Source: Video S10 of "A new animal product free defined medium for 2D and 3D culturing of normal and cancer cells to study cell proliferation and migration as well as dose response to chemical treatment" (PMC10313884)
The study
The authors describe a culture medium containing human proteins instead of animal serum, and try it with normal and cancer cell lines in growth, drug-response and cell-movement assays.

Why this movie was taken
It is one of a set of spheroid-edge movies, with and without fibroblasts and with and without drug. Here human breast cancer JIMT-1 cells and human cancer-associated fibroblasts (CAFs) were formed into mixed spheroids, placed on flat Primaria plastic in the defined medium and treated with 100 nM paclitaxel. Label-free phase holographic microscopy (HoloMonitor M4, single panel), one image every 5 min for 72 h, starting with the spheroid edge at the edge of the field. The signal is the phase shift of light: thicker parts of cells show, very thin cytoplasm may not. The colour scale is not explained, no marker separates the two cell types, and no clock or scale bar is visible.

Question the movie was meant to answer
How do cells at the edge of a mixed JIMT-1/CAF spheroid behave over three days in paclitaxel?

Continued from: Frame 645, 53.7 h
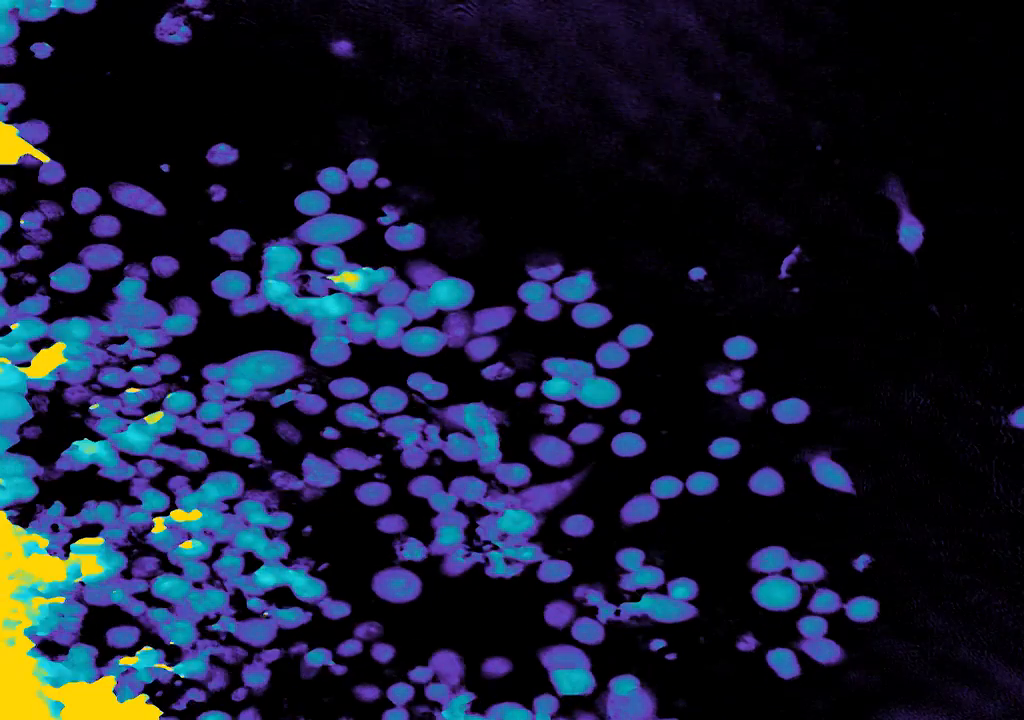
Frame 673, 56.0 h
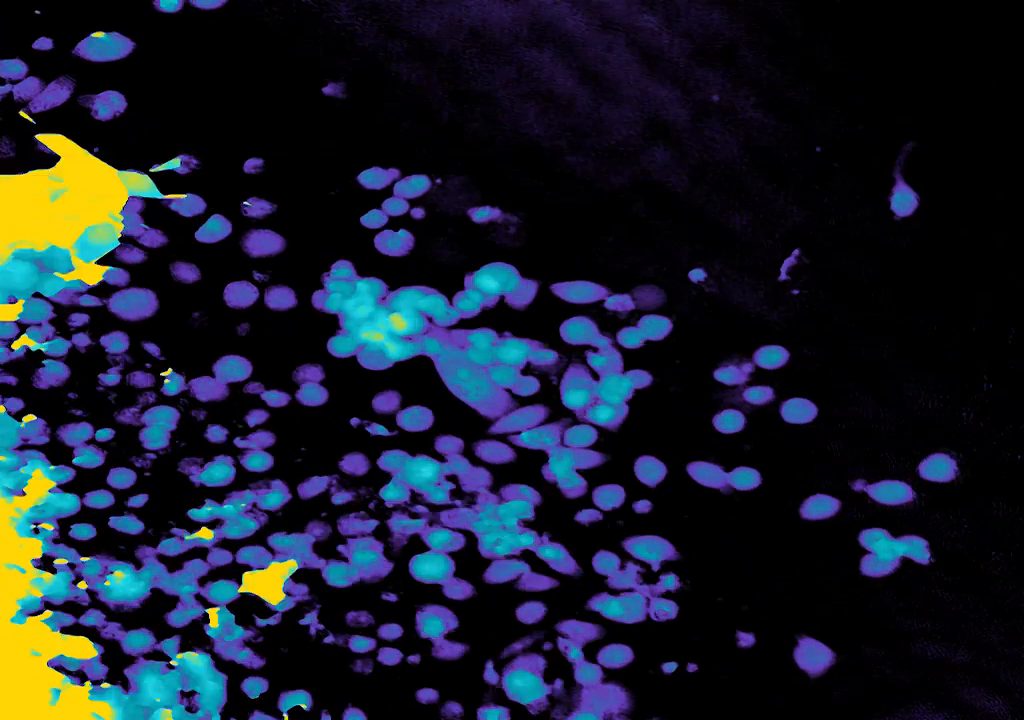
The leading cluster is pulling itself back together: the arc that opened by 53.7 h closes by 54.8 h into a thicker, rounded aggregate, which drifts outward and sends out a chain of cells. Cell-cell adhesion and contractility probably drive this compaction, so the opening was temporary. Meanwhile, one broad cell crosses roughly a fifth of the field outward. It rounds at 54.4 h, slips past the cluster, then elongates into a wedge against the aggregate, with compact cells alongside. This resembles a CAF moving through cancer cells, but its identity and any pulling remain unproven.

Farther out, the eight-cell group splits by 54.1 h. Some larger members turn inward, while about four stay out and tighten into a clump. A pair enters across the far border by 54.4 h, moves inward, then separates. Nearer the mass, cells become sparser while grainy bodies persist, suggesting that outward movement outpaces supply, perhaps alongside some loss to death. The sudden thick patch there at 56.0 h is probably largely phase error.

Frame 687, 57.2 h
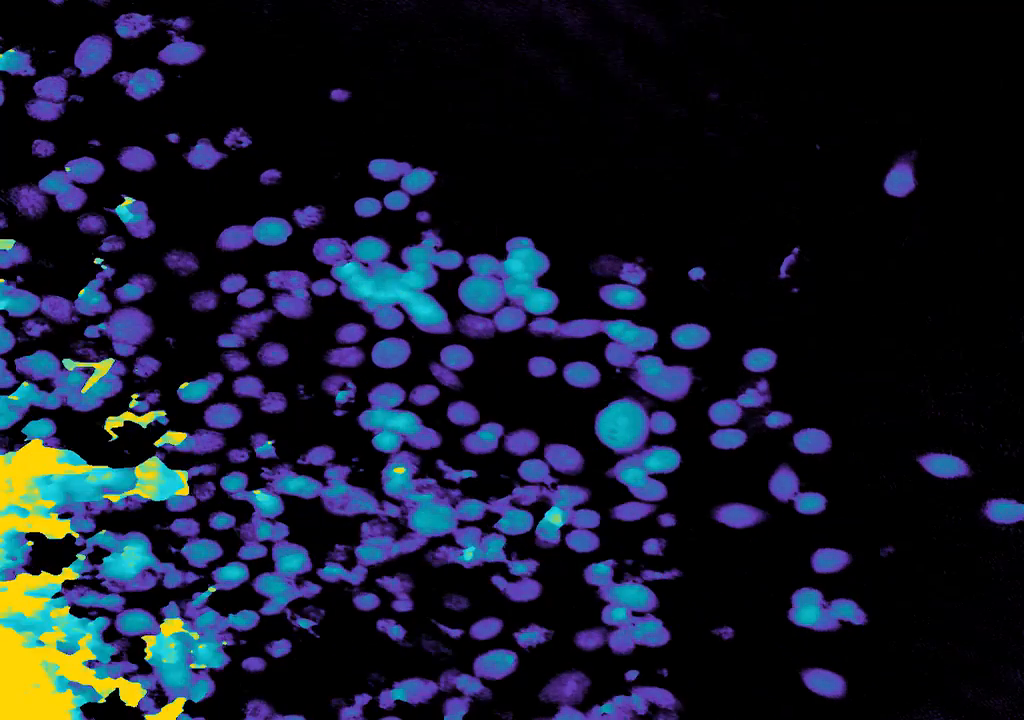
The broad cell that wedged into the leading aggregate now breaks free and changes its mode of shape. By 56.6 h it lies beyond the cluster as a smooth lens; by 57.0 h it is a large, thick, rounded cell, having moved outward roughly a seventh of the field. Loss of adhesion with cortical contraction probably rounds it. It rounded and re-spread earlier without dividing, so a migratory cycle is likelier than mitosis, though mitotic entry remains possible. The aggregate it left loosens and by 57.2 h shows a gap between two groups, so the recent compaction was again temporary.

True mitosis looks different: among grainy bodies at the inner margin, a smooth oval cell separates into two half-sized daughters at about 57.1 h, so division and death still coexist there in paclitaxel.

Farther out, the tight clump drifts inward while two single cells continue outward, one reaching the border: staying attached does not favour outward travel. The tailed cell shortens its long process as its body shifts toward it, consistent with actomyosin pulling the body along.

The thick patch near the mass vanishes by 56.2 h, exposing separate cells, which confirms phase error. Cells there still cover less of the plastic than at 53.7 h, roughly two-fifths instead of half, so outward movement or death continues to outpace supply.

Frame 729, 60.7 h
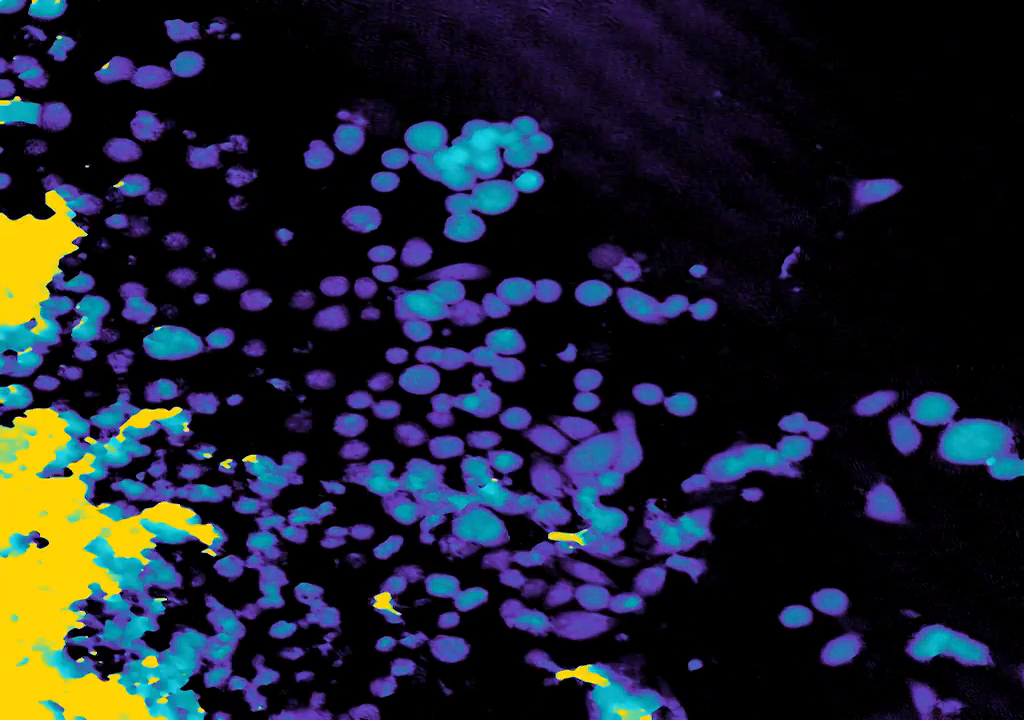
The large, thick cell is migrating rather than dividing: over 3.5 h it travels outward by about a third of the field, switching from round to lens-shaped, round and elongated again without visibly splitting. This weakens the mitotic reading from 57.2 h; fast crawling with weak adhesion and strong cortical contraction is likelier, though its nuclei are unresolved. From about 59 h a compact cell keeps pace within a fraction of a cell width, its contact opening and closing, and a thinner cell lies flattened along the large cell's flank. Loose adhesion could couple them, or all three may simply be following the same path. A second broad cell moves outward more slowly, ringed by compact cells.

A compact cell at the outer margin, by contrast, splits cleanly into two equal daughters at about 60.6 h, so division in paclitaxel continues into the third day.

The leading aggregate regroups by 58.9 h, stays linked by a chain through 60.1 h, then lies separated from the marginal population at 60.7 h. Adhesion within the aggregate probably outlasted the linking contacts as its cells crawled away.

The distant tailed cell re-extends a long, thin process by 58.9 h, then shortens into a wedge, so it still remodels its polarity in paclitaxel. Grainy bodies persist near the mass, whose erratic outline reveals no reliable growth.

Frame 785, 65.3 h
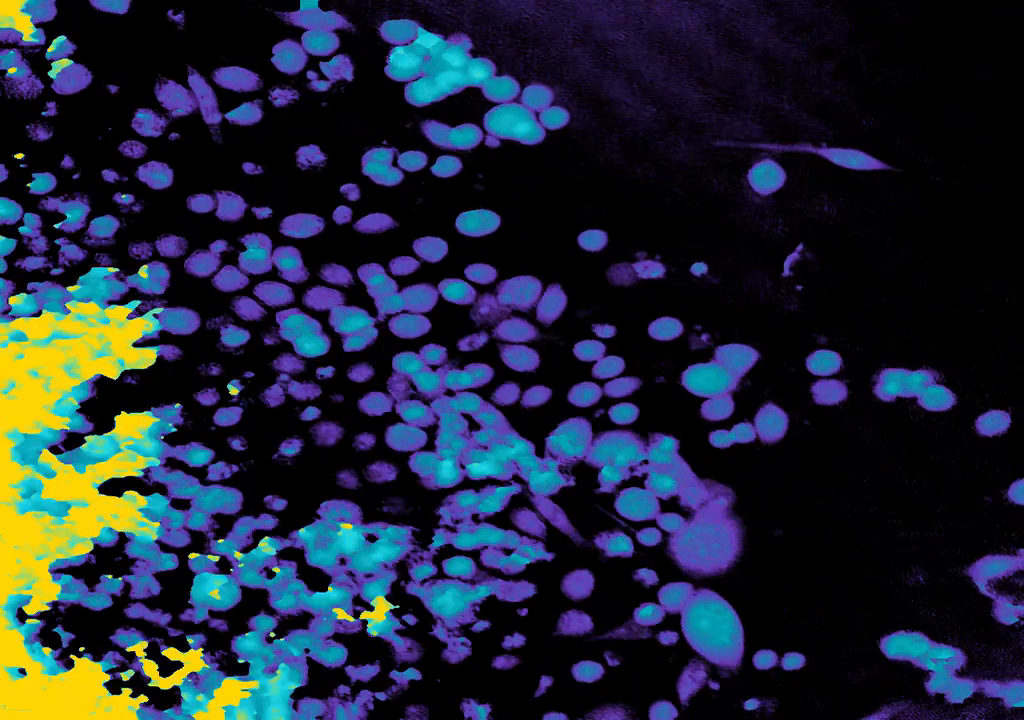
The large, thick cell type at the front reverses direction as readily as it advances. The earlier outbound cell reaches the border at 61.4 h. A similar cell re-enters from about 62.5-63.0 h a short way along the same border, very probably the same one, and crosses more than a quarter of the field inward by 65.3 h, intact and with compact cells against it. By then it is passing a broad, thin cell that had extended a long outward process at 63.0 h, then shortened into a rounded fan. Strong motility without persistent direction fits CAF-like or multinucleated cells, though neither identity is shown.

Another broad, spread cell shows that shape does not exclude proliferation: it draws in and rounds up by 62.3 h, then splits into two similar daughters at about 62.7 h. Whether it is a CAF or a spread cancer cell, it completed mitosis in paclitaxel.

The distant tailed cell turns from wedge to triangle, then extends a long process by 63.8 h. A compact cell arrives only afterwards, touches it at 64.6 h and passes alongside, so contact did not trigger this repolarisation.

The detached aggregate travels away from the marginal crowd, stretching at 63.8 h yet staying together, so its cell-cell adhesion now looks more durable. Grainy bodies persist without widespread loss.

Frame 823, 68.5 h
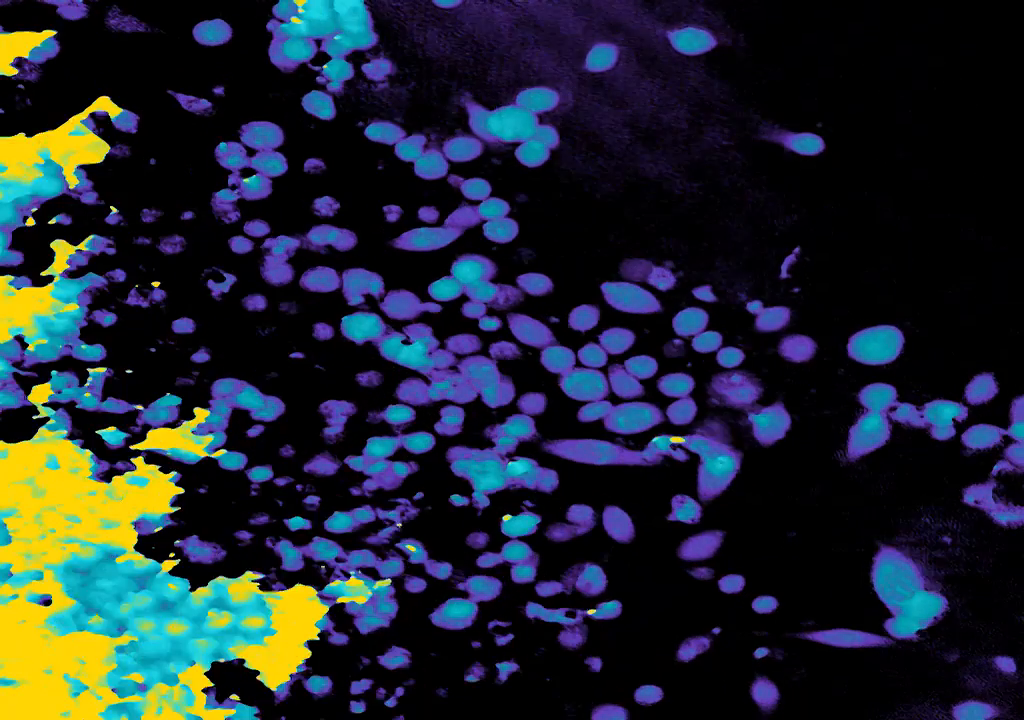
The detached aggregate splits in two: its chain parts by about 66.4-66.9 h, and by 68.5 h one clump has crossed toward the border while the other remains on open plastic. I overstated its durability at 65.3 h; its cell-cell adhesion can still yield as members crawl apart.

The broad fan stretches into a long, CAF-like spindle by 67.4 h with a compact cell at its outer end, then shortens and thickens with that cell still attached, about a fifth of the field farther out. Actomyosin contraction probably hauled its rear forward; whether the compact cell pulled or was pushed is not shown. By 68.5 h a thinner spindle touches the same compact cell from the inner side. The large, thick cell instead goes back toward the spheroid without visibly dividing, and is no longer seen by 68 h.

The distant tailed cell retracts its process by 68 h, after a compact cell touches it and moves on; contact is a possible trigger, not a proven one. Nearer the mass, grainy and broken bodies persist, suggesting continued local death, but cells cover about as much plastic as three hours earlier. Thick patches there remain unreliable.

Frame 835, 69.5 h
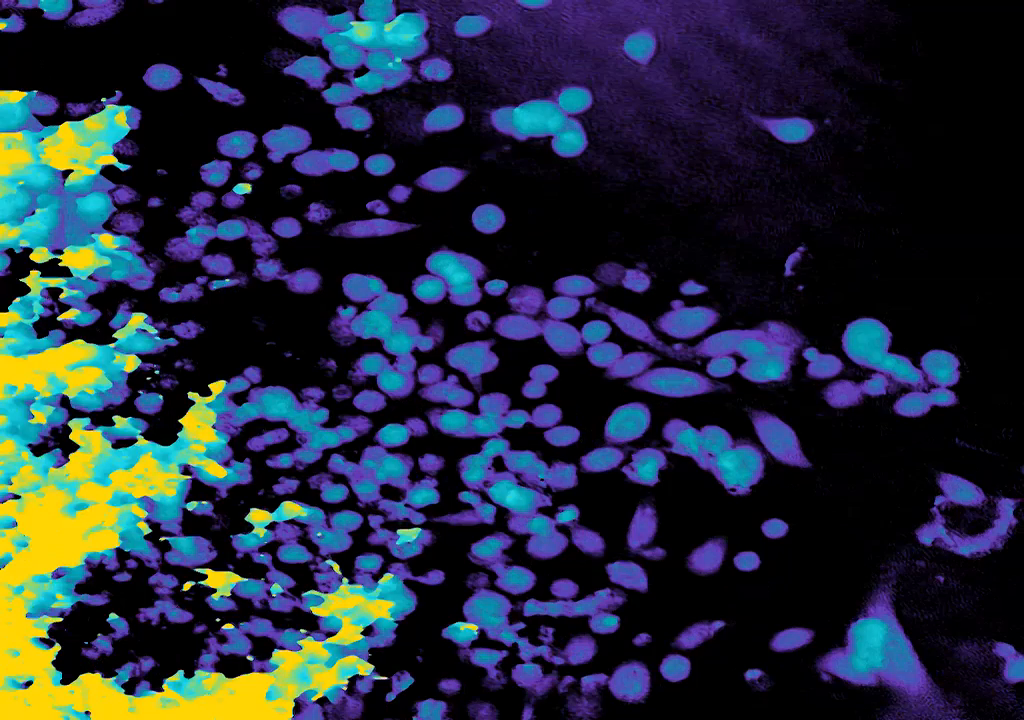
CAF-like cells keep exchanging partners and repolarising late in paclitaxel. The thin spindle whose tip already touched the fan cell's compact partner follows it outward, then shortens against it by about 69.2 h. The assembly next shifts back toward the spheroid and spreads into a thin, three-pointed shape by 69.5 h, with thicker compact cells lying over its inner side. The fan cell is probably rebuilding several protrusions at once, though one corner may still be the spindle. Contact may have triggered this, but the fan was already remodelling.

A wedge-shaped cell leaves the outer chain and runs roughly a tenth of the field inward, stretching, compacting beside the marginal cells, then elongating along a new axis. Its former companions gather instead against the large, thick front cell, which stays undivided, again favouring brief adhesion over fixed leadership.

Nearer the mass, the sheet-like patch vanishes within minutes, exposing many separate cells, so it was a phase error rather than tissue. Grainy bodies persist among them without an evident wave of death.

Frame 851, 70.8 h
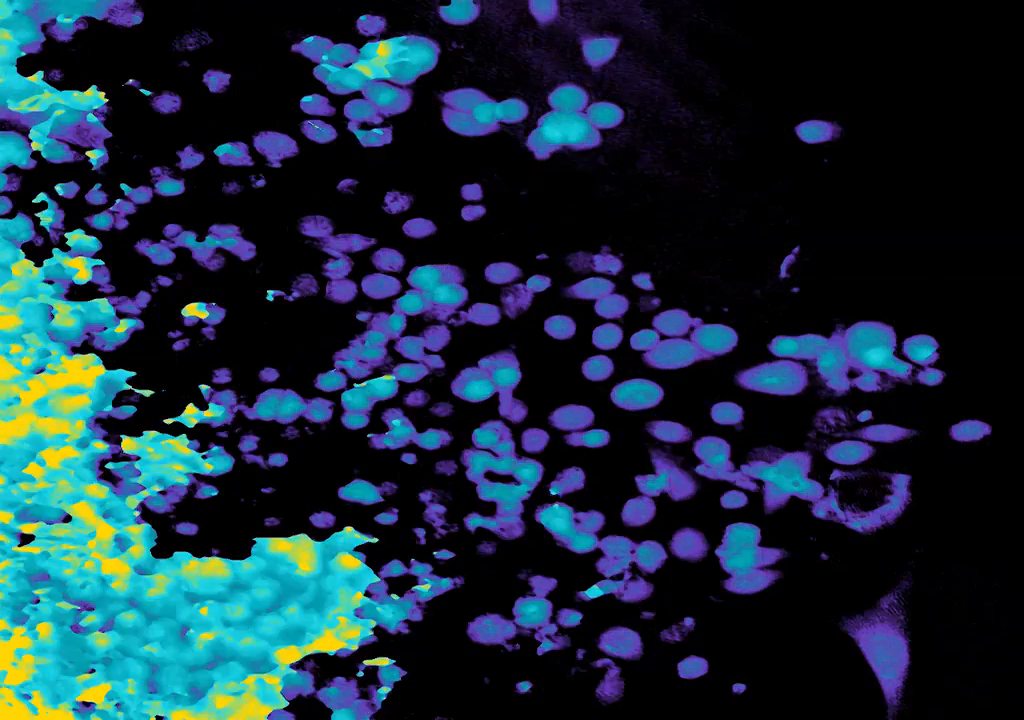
The CAF-like fan cell lets go of its compact companions and repolarises again late in paclitaxel. It narrows into a long spindle by 69.9 h, with thick compact cells bridging its side through 70.4 h, and sends a thin, broad process toward the crescent-shaped cell. By 70.6 h the companions have come away, and by 70.8 h the cell is a triangle standing alone, its process largely withdrawn or too thin to register, while what look like the same compact cells move inward toward the margin. Adhesions probably yield as they crawl in different directions. The thickest material leaves with them, so it belonged to cells overlying or abutting the fan cell, whose own body stays moderately thick.

A thin, crescent-shaped cell shifts roughly a tenth of the field inward to meet the inner chain, and the distant tailed cell retracts its process into an oval. The large, thick front cell stays undivided among its compact neighbours.

Beside the mass, a cobbled sheet appears while nearby cells vanish within minutes, too fast for growth or death, so phase error is likelier.

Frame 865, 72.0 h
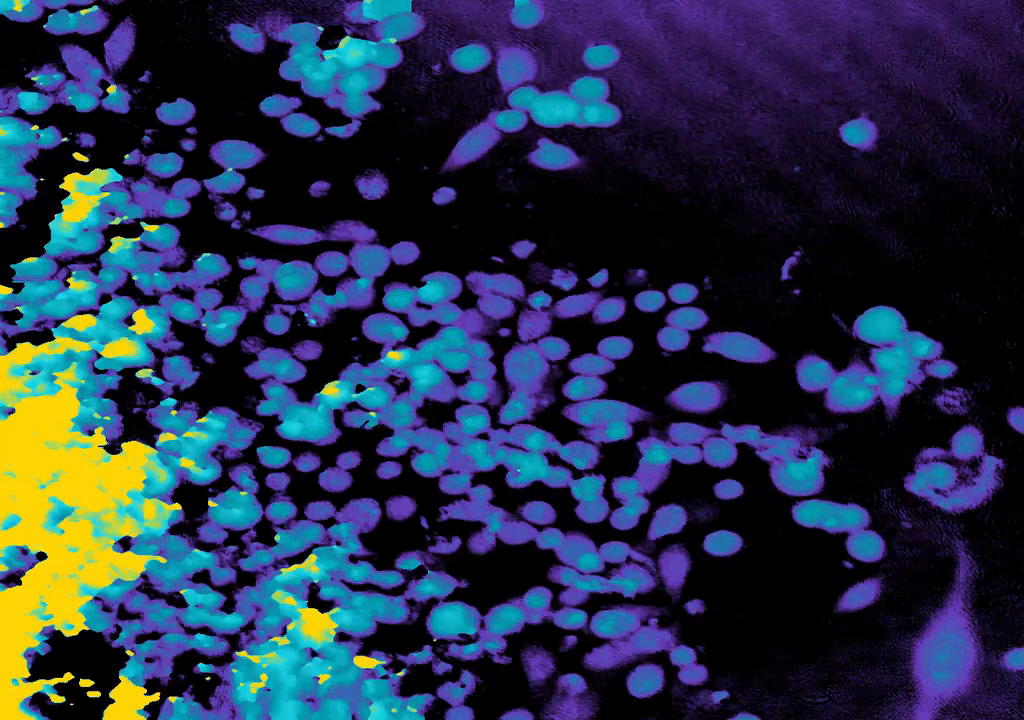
The CAF-like triangle is still remodelling at three days: standing alone, it narrows to a spindle by 71.2 h, then gathers a thicker, teardrop body behind a long, thin process by 72.0 h. Actomyosin contraction probably concentrates its contents while the process stays adherent.

The thin crescent cell reverses its inward move and travels roughly a tenth of the field outward, compact cells against it by the end. In the front group, two cells stretch into spindles by 71.2 h and shorten again by 71.6 h, while the large cell rounds without dividing. Behind them a smaller rounded cell does divide, separating into two equal daughters at about 71.6 h, so mitosis is still being completed at the very end of the recording.

The sheet breaks up within minutes to expose many separate cells, supporting phase error and making the apparent crowding no proof of proliferation. Paclitaxel thus leaves shape change, dispersal and some division working, with scattered grainy bodies; this movie alone cannot measure any slowing or added death.

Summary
A spheroid disperses when edge cells loosen their neighbour contacts, grip the plastic and crawl, probably through integrin adhesion and actomyosin. Here a few separate cells lay outside the mass at 0 h. By 18 h marginal clusters had loosened and CAF-like spindles had polarised. The outer front then gained little ground to 27 h as crawlers kept turning, but by 36.0 h a broad marginal population had formed, and by 53.7 h it extended over most of the field. Outward migration probably supplied most of it; cells entering across the far borders and cell division added some.

Division continued throughout. At least twelve cells visibly split into two similar daughters: at about 1.5, 12.4, 13.6, 18.4, 24.7, 28.4, 52.4 (two), 57.1, 60.6, 62.7 and 71.6 h. Splits in the crowded zone would have been missed.

From about 47 h, cells repeatedly clumped, travelled and separated. One aggregate left the marginal crowd by 60.7 h, stood apart at 65.3 h and split by 66.9 h. CAF-like cells cycled between spindle, fan and rounded shapes until 72.0 h, exchanging compact partners. Grainy, breaking bodies persisted, suggesting scattered death without a visible wave.

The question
The movie answers this partly. Edge cells disperse as individuals, chains and temporary groups, and some divide, throughout three days in paclitaxel. CAF-like cells keep extending, retracting and reversing, but contact with compact cells is usually brief, so stable leadership is not supported. Most recognisable cells stay intact, and neither population-wide rounding nor a complete block of division is seen. In other breast cancer cells paclitaxel can act through faulty, multipolar division rather than arrest (PMC10602348); whether these daughters inherited balanced chromosomes is invisible here.

The study's companion movies give a rough control. Isolated compact cells in the untreated JIMT-1/CAF spheroid typically moved somewhat farther per 10 min, so steps here were about 15-25% shorter. With one spheroid each and different starting layouts and display scales, that is a hint of slowing, not a drug effect. Cell death and division rate could not be compared. Cell type is also uncertain: the untreated JIMT-1-only spheroid contains broad, spindle-shaped and crescent-shaped cells too, so 'CAF-like' describes shape only. Phase errors make growth or shrinkage of the mass unmeasurable.

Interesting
1. Some cells divide in 100 nM paclitaxel, including a broad, spread cell that rounded up and split at 62.7 h, while other large, smooth cells crawl for hours undivided (53.7-65.3 h). The dividers may have taken up less drug or tolerated it; the large cells may have slipped out of mitosis multinucleated, or simply be large. Confidence: high for the splits, low for why. Test: image histone-tagged nuclei with and without drug, and score mitotic duration, spindle poles and daughter survival.

2. Clusters compact, open, detach and split (53.7-68.5 h). Adhesion and contractility may be balanced so that groups travel but exchange members. Confidence: high for regrouping, moderate for mechanism. Test: image tagged E-cadherin, then block it or inhibit myosin, and track membership.

3. Compact cells repeatedly gather against broad or crescent-shaped cells, then leave; one clump thins out around a broad triangular cell at 52.3 h, and at 72.0 h some lie inside a crescent's curve. This could reflect weak heterotypic adhesion, matrix laid down by a spread cell, or chance crowding. Confidence: moderate for contact, low for attraction or CAF identity. Test: label CAFs, compare contact durations with randomised tracks and JIMT-1-only spheroids, stain fibronectin, and block N-cadherin/E-cadherin contacts.

